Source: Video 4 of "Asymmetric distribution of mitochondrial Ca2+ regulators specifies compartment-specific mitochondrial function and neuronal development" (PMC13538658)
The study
The authors compare calcium handling by mitochondria in axons and dendrites of cultured mouse pyramidal neurons, using calcium sensors, electrical stimulation, and changes in the levels of mitochondrial calcium regulators.

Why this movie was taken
It tests overexpression (OE) of MICU1 or MICU2, proteins that regulate the mitochondrial calcium uniporter, in axons of cortical neurons at 15–21 days in vitro. Mitochondria carry the matrix calcium sensor mito-jGCaMP8m (brighter when calcium rises), shown in pseudocolour from dark blue (low) towards yellow and red (high). Rows: control, MICU1 OE, MICU2 OE; to the right of each, a trace of intensity against time. All are in 30 µM CPA, which blocks refilling of the ER calcium store. Each stimulation is 10 pulses at 10 Hz. The movie shows the first, then the second, about 7 min later; the time axis of each runs to about 30 s. Imaging was at 2 Hz. The scale bar is unlabelled here; it is 5 µm in the matching figure.

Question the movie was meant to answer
How does calcium in axonal mitochondria behave at each of the two stimulations under CPA, and does MICU1 or MICU2 overexpression alter this?

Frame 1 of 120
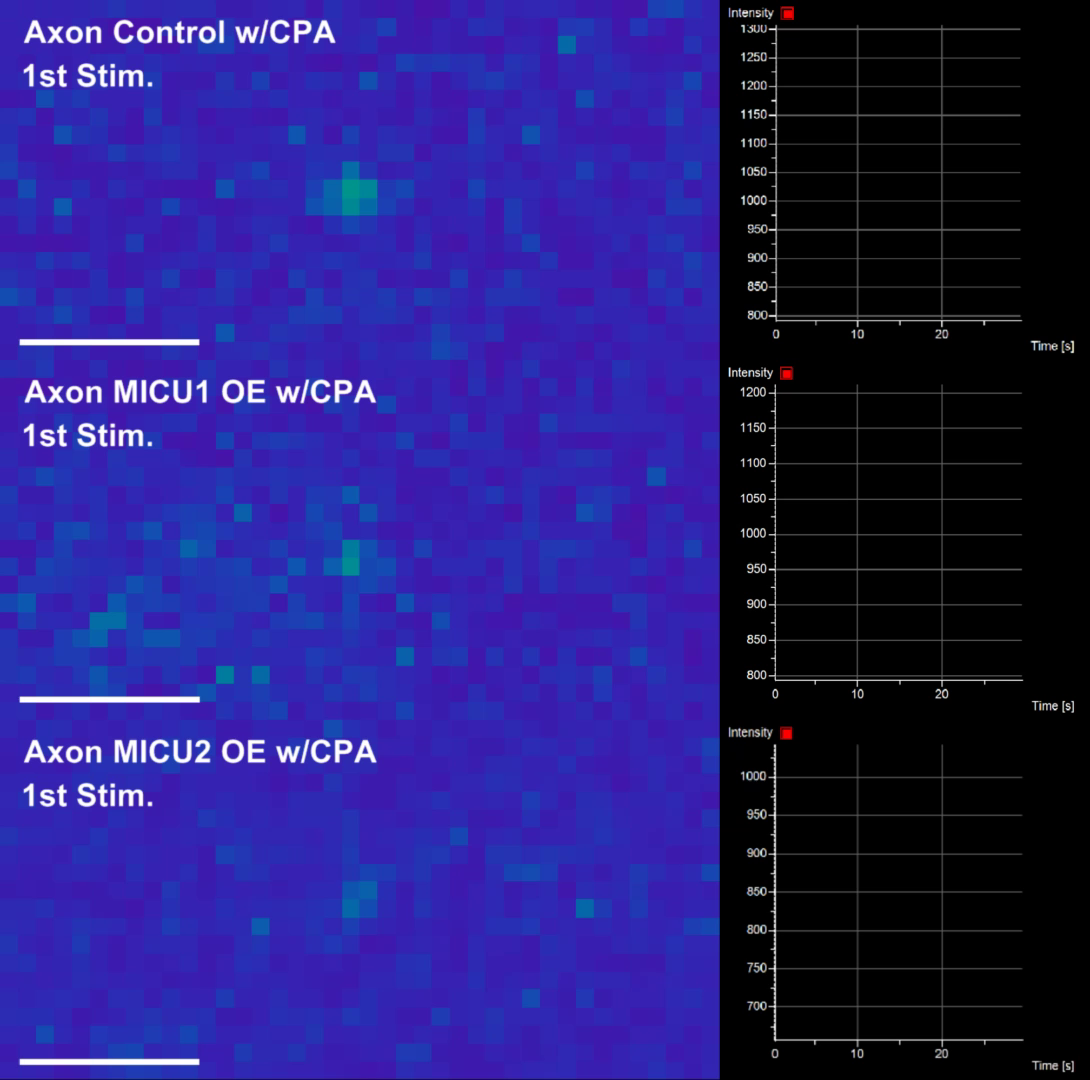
Each row follows a short stretch of cortical axon with what is probably a single mitochondrion near its centre, its matrix filled with mito-jGCaMP8m. When a train of action potentials invades an axon, voltage-gated channels admit calcium, and some of it crosses the inner mitochondrial membrane through the uniporter, pulled by the matrix-negative potential. Exchangers then return it to the cytosol. In other cells, MICU1 and MICU2 sense cytosolic calcium as a pair, holding the uniporter shut at rest and letting it open when calcium rises; matrix calcium in turn can stimulate ATP production. CPA blocks SERCA, so the ER can neither take up cytosolic calcium nor refill what it leaks or releases. Two 10-pulse trains about 7 min apart therefore test how mitochondria handle repeated calcium entry without a working ER pump, and whether extra MICU1 or MICU2 changes that.

The mitochondria are now at rest, before any visible response to the first train: the sensor is dim, with a small spot in control and fainter ones, barely above noise, in the MICU1 and MICU2 axons, and the traces are still empty. This fits low matrix calcium. The brighter control spot cannot be read as higher resting calcium, because raw intensity also depends on how much sensor and mitochondrion each spot contains.

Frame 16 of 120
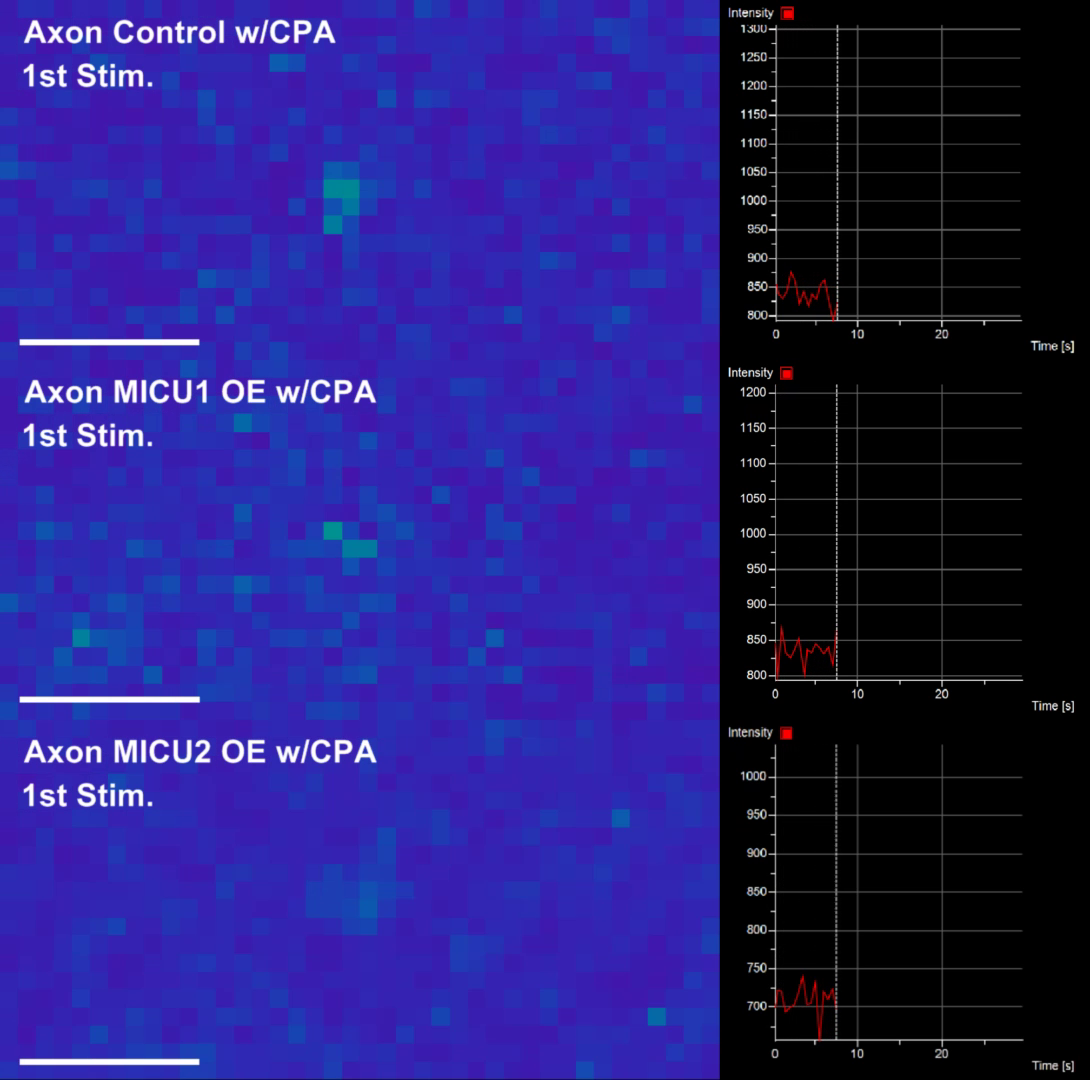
The three axonal mitochondria stay at rest for these first 7.5 s, with no matrix calcium transient that rises above the noise. The mito-jGCaMP8m traces flicker around a flat level, near 840 in control, 830 with MICU1 and 710 with MICU2. Control's last dip and MICU1's last uptick are no larger than earlier swings, so neither counts as a response.

A steady matrix signal suggests that whatever calcium enters at rest is matched by efflux, probably with little uniporter flux. Blocking SERCA lets the ER leak without recapture, yet no upward drift appears in any matrix over this window. Any leaked calcium may be too little or too well cleared from the cytosol to load the mitochondria, though a small rise could hide in the noise. These levels are the baseline for judging the first train. Their differences between rows do not show that MICU1 or MICU2 changed resting calcium.

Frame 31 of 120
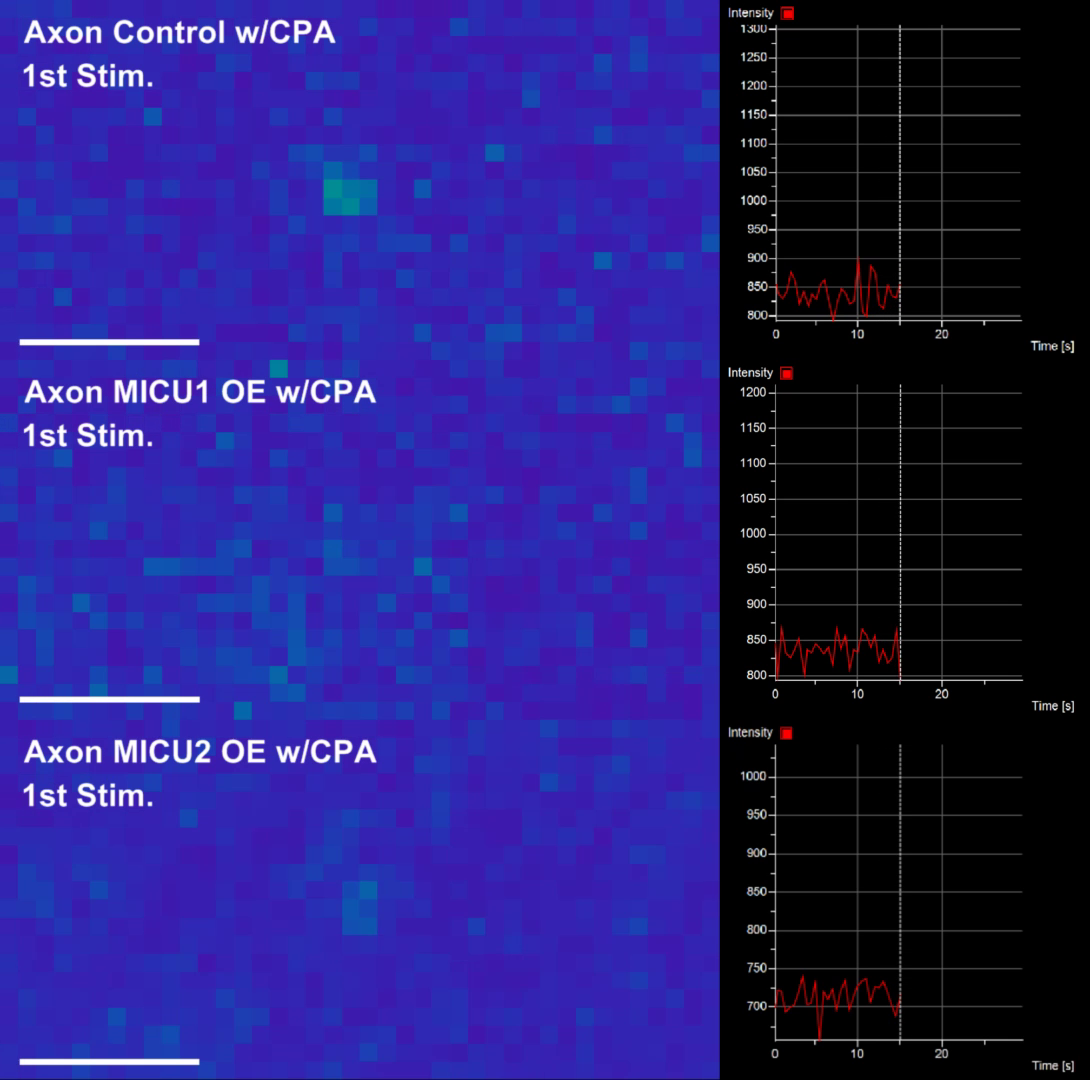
The three axonal mitochondria still hold a low, steady matrix calcium level at 15 s, and none has yet taken up a clear calcium load. The control trace jumps to about 900 near 10 s and almost as high about 1.5 s later, slightly above its earlier swings. Each jump collapses within about a second and leaves no plateau, so these isolated points are more likely noise from a dim spot than matrix transients. Brief uptake cannot be excluded, because in cortical neurons small matrix transients can decay with a time constant near 0.7 s (PMC8906805). The MICU1 and MICU2 mitochondria stay near 835 and 715.

No stimulus is marked, so the flat traces cannot show whether the train has yet to arrive or came without enough calcium entering the matrix. The absence of drift over 15 s strengthens the view that resting influx and efflux balance despite SERCA block, and gives no sign so far that extra MICU1 or MICU2 disturbs that balance.

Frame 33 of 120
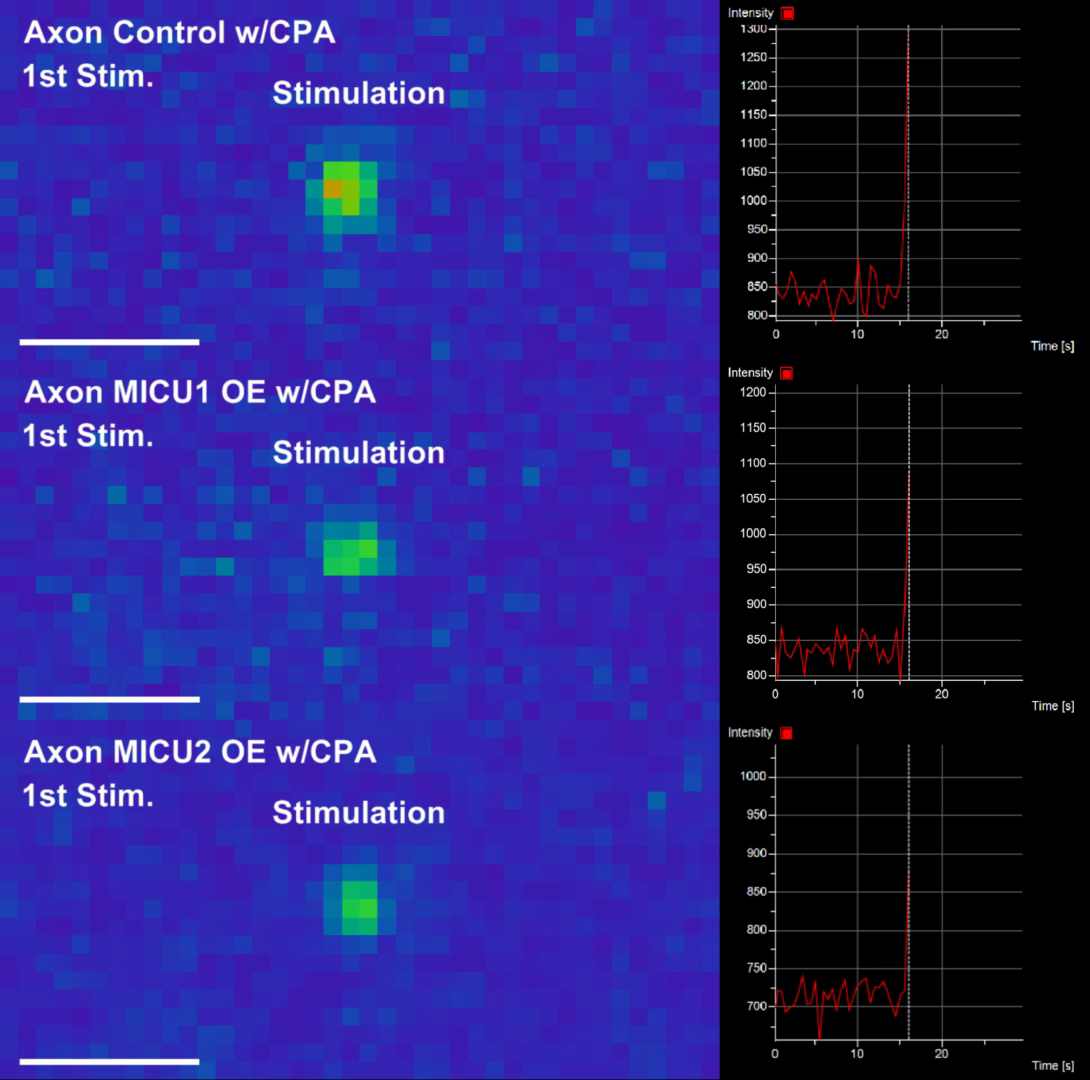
All three axonal mitochondria are now taking up calcium in response to the first train, which is marked from 15.5 s; the earlier flat traces were therefore pre-stimulus rest. The control matrix climbs from about 850 to about 985 by 15.5 s and nearly 1300 by 16 s, while MICU1 reaches about 900 and then 1090. MICU2 is still within its noise at 15.5 s, then jumps to about 880.

Action potentials probably open voltage-gated channels, and the cytosolic rise relieves MICU gating so that the uniporter carries calcium in faster than exchangers remove it. The steep rise shows that extra MICU1 or MICU2 does not prevent uptake, and that uptake survives SERCA block, although calcium still held in the ER could contribute. The smaller raw rises with MICU1 and MICU2 could reflect less sensor or less calcium entry, and MICU2's one-frame delay could be a higher gating threshold or simply timing. The 1 s train may still be running, so these are not yet peaks.

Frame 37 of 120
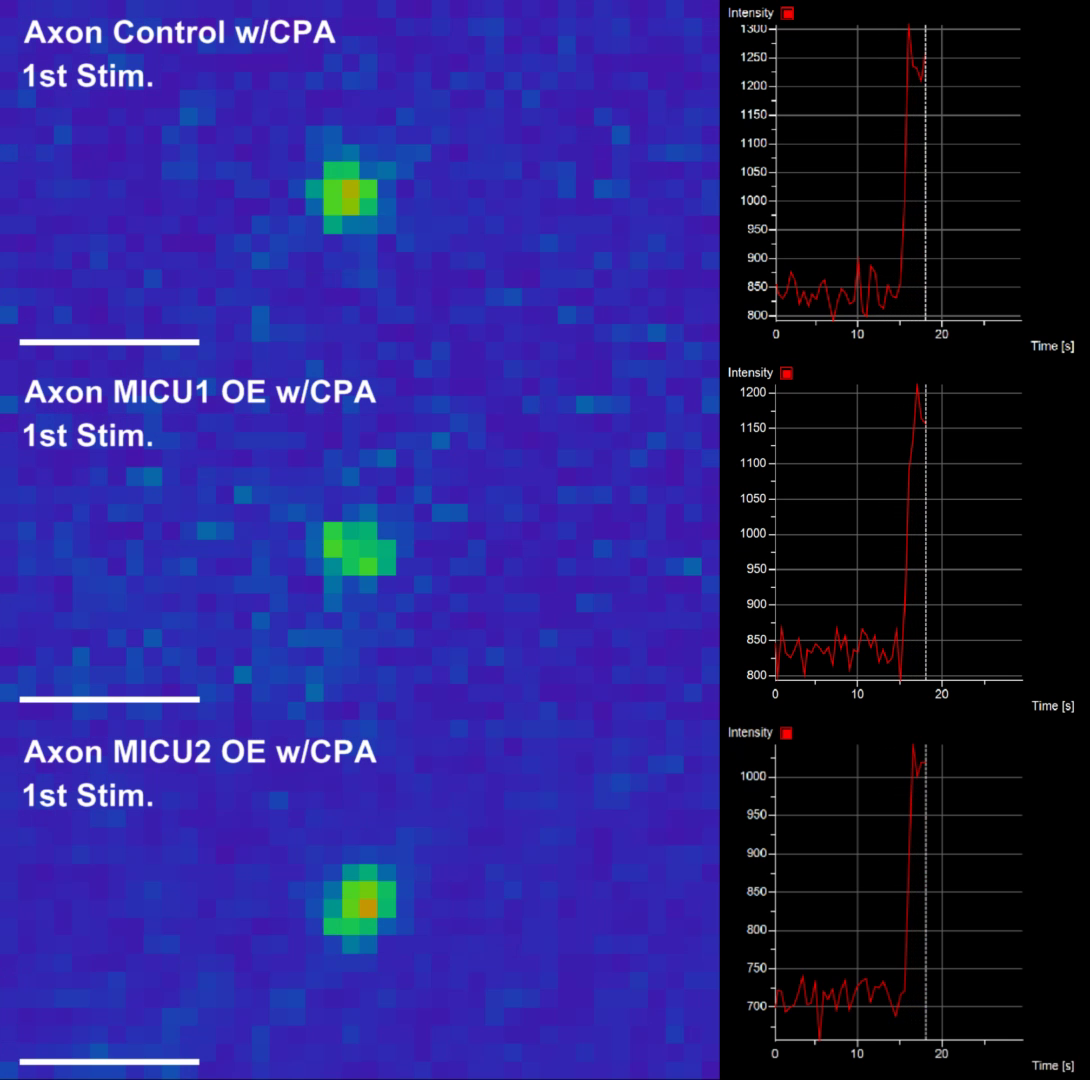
The matrices have stopped filling and now hold most of the calcium they gained, about 1.5 s after the 1 s train should have ended. The control signal peaks near 1,305 at 16 s, MICU2 near 1,040 at 16.5 s and MICU1 near 1,210 at 17 s. By 18 s they sit near 1,250, 1,020 and 1,155, with the small dips close to noise.

Uptake was therefore fast and clearance is slow. Cytosolic calcium probably falls soon after firing stops, letting MICU gating close the uniporter, while exchangers, probably mainly the sodium–calcium exchanger NCLX, empty the matrix more slowly. Matrix phosphate buffering, residual influx, slow sensor unbinding or partial sensor saturation could also sustain the plateau.

The gap noted earlier has narrowed: peaks are roughly 55% above baseline in control and 45% in both MICU axons, uncorrected for background. With one mitochondrion each, neither this difference nor the staggered peaks establishes a MICU effect.

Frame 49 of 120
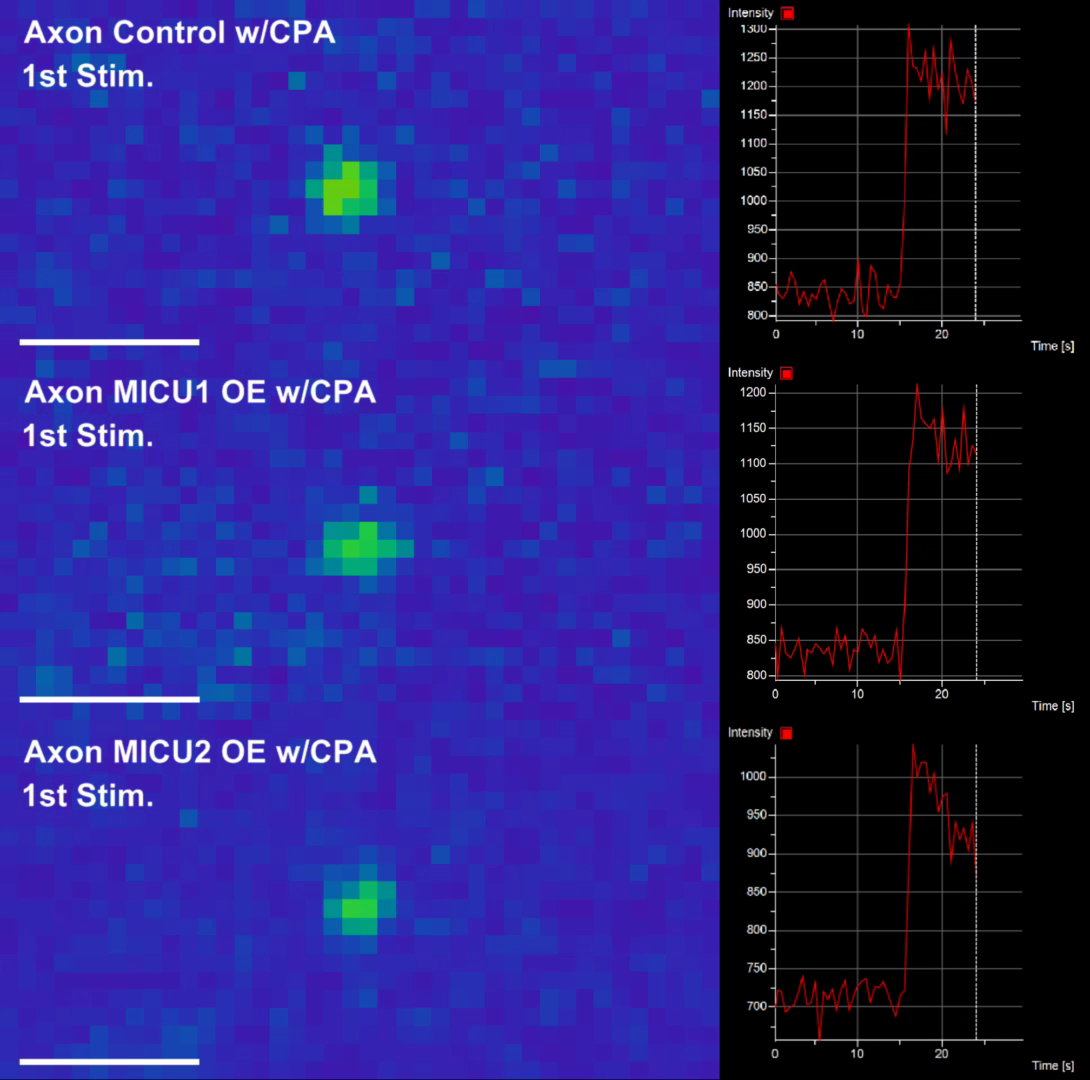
The three matrices are emptying, but unevenly: the MICU2 mitochondrion is shedding its calcium steadily, while control and MICU1 keep most of theirs. From 18 to 24 s, MICU2 falls from about 1,010 to an average near 915 over the last 3 s, so it has lost roughly 40% of its peak rise. Control fluctuates around 1,210 and MICU1 around 1,125, each still holding nearly 80% of its gain. Their individual spikes and dips, and MICU2's final dip to about 870, are within the noise.

The matrix signal falls when efflux exceeds any remaining uniporter influx. Extra MICU2 may make the uniporter close more firmly as cytosolic calcium drops, leaving exchangers such as NCLX less influx to oppose. Faster exchange, weaker matrix buffering, faster cytosolic clearance or less sensor saturation could produce the same decay. Bleaching is an unlikely cause, since the bright control matrix barely dims over the same frames. One mitochondrion per condition shows a difference here, not yet a MICU2 effect.

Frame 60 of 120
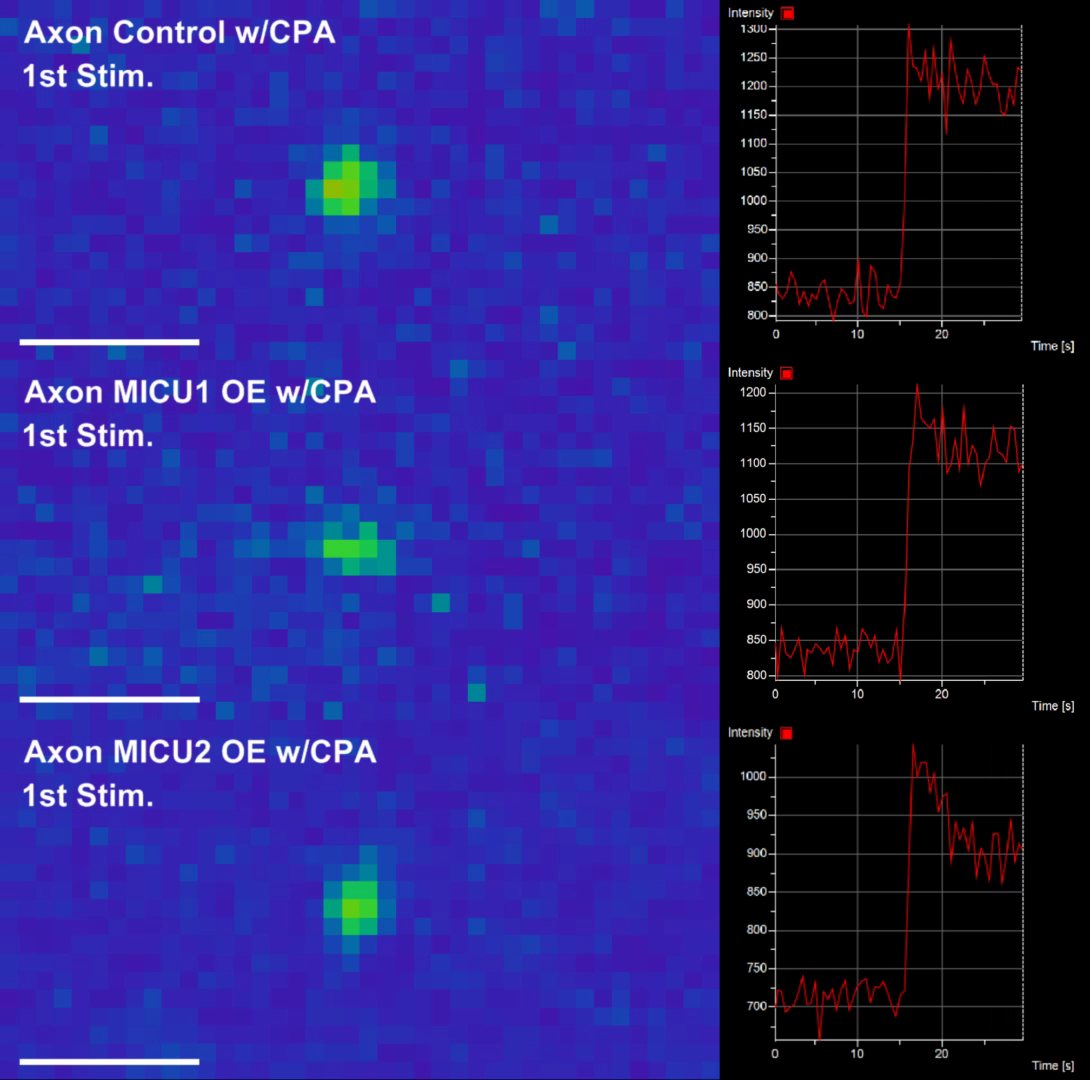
All three axonal mitochondria end the first recording still loaded, about 13 s after the train should have finished, and MICU2's early emptying has largely stalled. Its signal fluctuates between about 860 and 945 from 24 s onward, averaging near 900, so a little over half its peak gain remains. Control stays around 1,200 and MICU1 around 1,110, each keeping roughly three-quarters of its gain with no clear further loss.

Near-flat matrix calcium means that efflux is either slow or nearly matched by continuing influx. Phosphate-bound calcium could also be re-released as free calcium leaves, and sensor saturation could hide some decline in the brighter matrices. MICU2's slowing weakens the simple idea that firmer uniporter closure lets exchangers drain the matrix steadily; a fast phase followed by a slow one fits better.

None of the matrices has returned to rest, so the baseline before the second train will show whether the intervening 7 min suffice to clear this load under CPA.

